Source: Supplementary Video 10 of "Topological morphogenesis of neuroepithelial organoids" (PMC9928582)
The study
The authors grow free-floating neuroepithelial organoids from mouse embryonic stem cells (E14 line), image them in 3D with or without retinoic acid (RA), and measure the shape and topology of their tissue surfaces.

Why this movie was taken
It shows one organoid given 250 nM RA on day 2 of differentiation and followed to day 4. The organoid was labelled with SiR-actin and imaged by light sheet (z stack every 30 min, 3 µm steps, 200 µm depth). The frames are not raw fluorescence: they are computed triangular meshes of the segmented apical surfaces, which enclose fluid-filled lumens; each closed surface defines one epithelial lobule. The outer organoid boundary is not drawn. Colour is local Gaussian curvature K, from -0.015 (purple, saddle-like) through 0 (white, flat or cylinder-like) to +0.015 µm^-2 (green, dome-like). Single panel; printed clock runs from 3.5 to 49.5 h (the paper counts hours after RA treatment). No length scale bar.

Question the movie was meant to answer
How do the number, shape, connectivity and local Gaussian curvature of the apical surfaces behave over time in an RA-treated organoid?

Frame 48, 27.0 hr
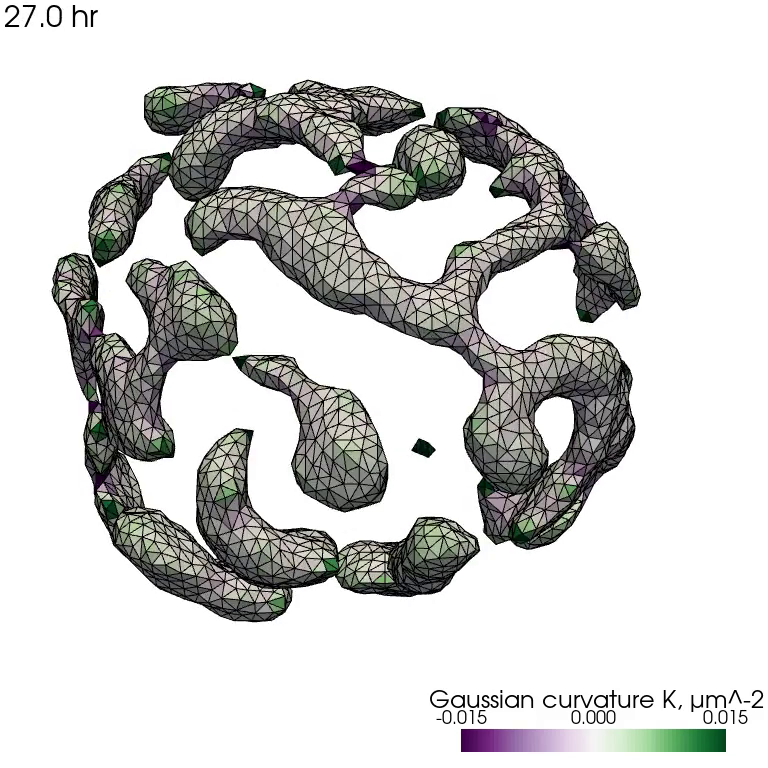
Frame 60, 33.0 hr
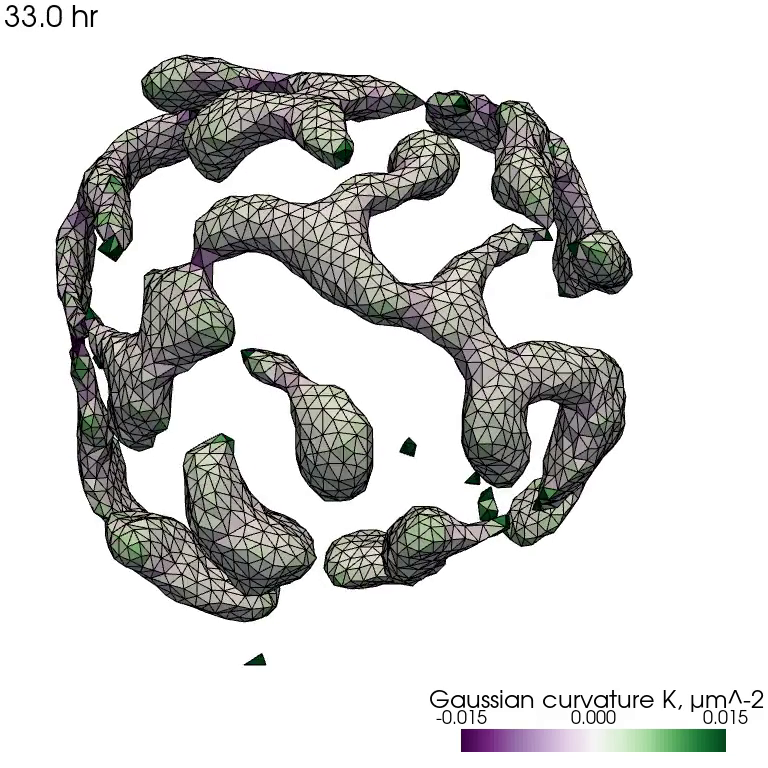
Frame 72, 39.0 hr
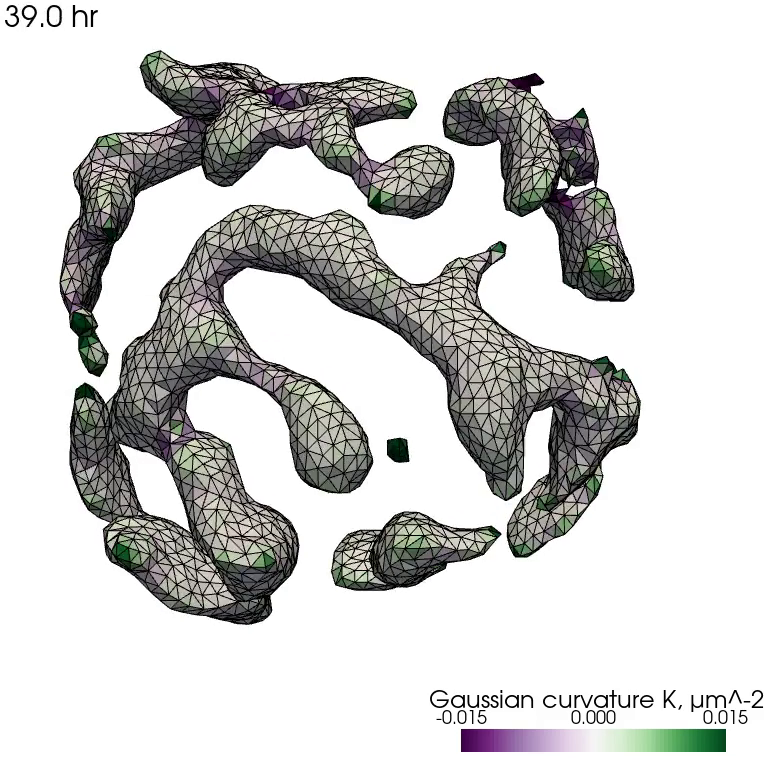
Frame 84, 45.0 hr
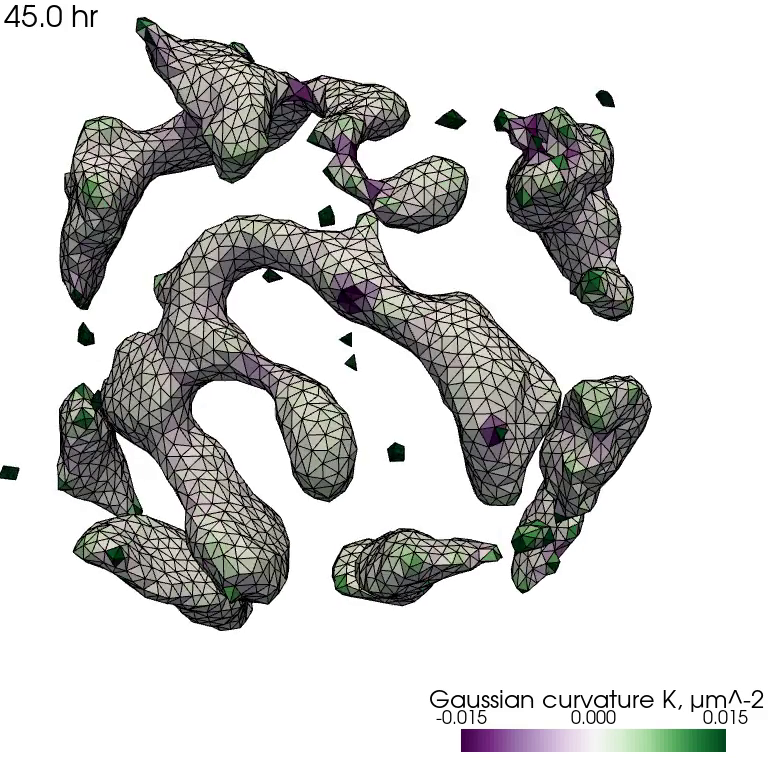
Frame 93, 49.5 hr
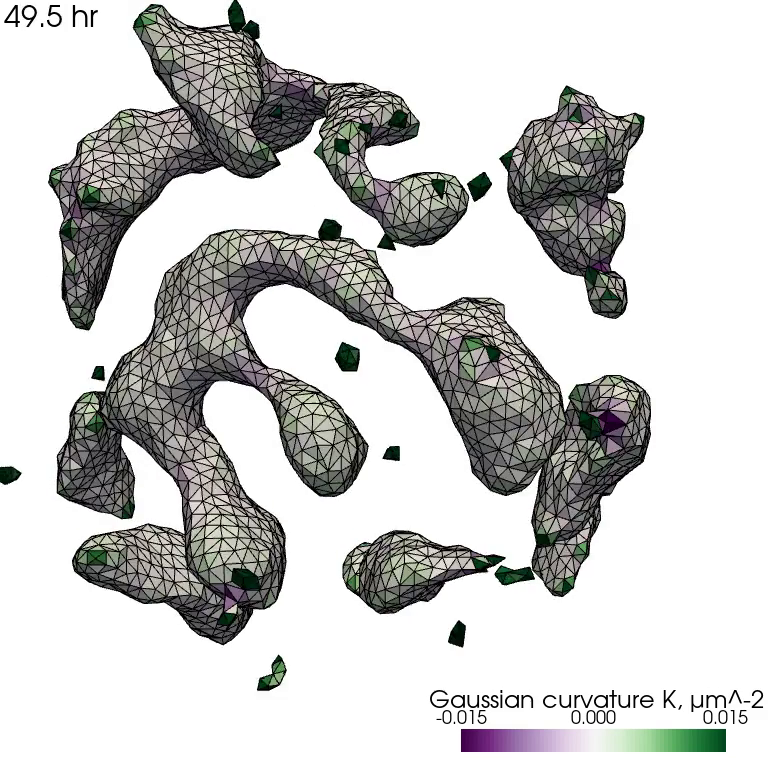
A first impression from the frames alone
Late specks persist and enlarge in place, so some may be new micro-lumens or actin-rich dying cells rather than noise. Seen: one tiny body lies between the arch and trunk in the sampled frames from 42.5 h to 49.5 h, growing from a few triangles to a small polyhedron. A second starts as two triangles between the trunk and broad lumen at 45.0 h, is a larger body at 45.5-46.5 h and remains at 49.5 h. Random segmentation errors should not keep their place and enlarge. Inference: these could be a late round of lumen formation, as the older lumens finish fusing, or extruded or apoptotic cells with dense actin. The second lies about midway between two lumens, where the basal sides of two epithelia may meet. That would be an unusual place for an apical lumen and slightly favours dying or extruded cells.

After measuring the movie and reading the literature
Late specks are older faint spots becoming detectable
In one mouse neural organoid, the clearest tiny body that seems to appear late between the big cavities matches two faint actin spots already visible more than 12 hours earlier, which brighten and run together; what the spots are (small cavities or dying cells) cannot be told from these movies.

What could not be tested comes first. Neither the raw z-stack nor any lumen or death marker exists for this organoid, so what the specks are remains inference. The data are one organoid, and no independent repeat is available.

The first reader saw two tiny closed surfaces appear late and enlarge between large lumens. One is confirmed: S2, between trunk and broad lumen, starts as two pieces of about 130 px (frame 84), becomes one body, and stays at 411-728 px. The other, S1, persists only patchily: it fragments, shifts and ends against the trunk silhouette. A third, S0, was overlooked; it was there long before and shrinks late.

The raw actin projection of the same organoid, registered in space and time (+7 frames), separates these cases. A blurred actin spot lies under 45 of 45 S0 bodies, 8 of 8 S2 bodies and 4 of 5 S1 bodies, against 12-14% of random positions. These are repeated frames of a few sites, not independent events. Among the other small late bodies in gaps only 15 of 30 have a spot, so noise or debris may well explain many late specks.

S2 is not born when it is drawn. Two of its two foci are visible about 16-17 h earlier. They brighten to about 40 grey levels when the two mesh pieces appear, and share one position in the last three raw frames. Over four tracked foci, none of 89 spot-frames below 37 was drawn, while 55 of 58 at 40 or above were. The authors define the apical surface as the brightest Otsu class of actin, which explains sudden appearance. A falling cut-off is not needed, and not shown: S2 itself brightened, although a projection proxy did fall.

I infer that the foci are residual micro-lumens. They are cell-sized and long-lived, and the fixed treated organoids contain many small ZO-1/PODXL-positive interior lumens. Against this, one focus of four rose and faded undrawn, S0 dims late, and two foci joining in projection could merely overlap at different depths. Dying cells remain possible.

The source paper shows small interior lumens, describes fusion of separate lumens and plots a modest late rise in lobule number and in 4π(N-g). Lumen fusion is also known in other organoids. What is left is the pre-history of one pair of foci. So the reader was right that S2 is a real structure and partly right that it grows, but wrong that it is new. A practical by-product is that this movie's clock runs about 3.5-4 h behind the other movies of this organoid.

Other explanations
(1) Random segmentation noise: about 0.03 for S0 and S2. Plausible for many of the other late specks: 15 of 30 in gaps have no raw spot, and several lie at or beyond the organoid edge.
(2) Lumens nucleated at about the time the mesh appears: about 0.05 for S2 (2 of 2 foci are older). Slow formation of S2b from about projection frame 59 is not excluded: it rose from 22 to 46.
(3) Dying or extruded actin-rich cells: about 0.25. Against: more than 12-20 h at one site, smooth outline. For: no marker evidence either way; S2c faded; S0 dims late.
(4) Falling cut-off alone: about 0.1. Projection proxy fell about 120 to 93, but S2 itself brightened, and the brightness at which spots are drawn looks about constant near 40. So a falling cut-off is not demonstrated.
(5) Blurred light from deeper lumens: may set the blur; cannot be tested without the stack.

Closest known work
Nearest: PMC9928582 (source; opened). Same organoid; it already shows small interior lumens, fusion of separate lumens and the late rise in N. What is left as new is only the pre-history and apparent joining of one pair of faint deep foci. PMC12238380 (opened, passages): lumens nucleate then fuse in MDCK, pancreatic and epiblast spheres; epiblast lumens fuse by cell motion at low pressure. Same kind, different tissues. PMC12390842 (opened, passages): light-sheet human brain organoids; lumen number rises then falls by fusion. Same kind, different species and timing. PMC7810754 (abstract opening only): actin in apoptotic extrusion, relevant to rival 3 only.

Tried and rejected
Equal clocks between mesh and projection: rejected (+7 frames). Silhouette correlation could not fix the offset. Trackers of checks (early frames) and 37 let S2a slip onto the trunk; replaced by peak-linked tracks, whose earliest S2a points (before about frame 56) are also near the trunk and not used. 'All three bodies match raw spots' was narrowed: S1 is 4 of 5. 'Late specks in general are real' was rejected: 15 of 30 others have no raw spot. Falling cut-off as sole cause: not demonstrated. Untreated control: not a fair test.

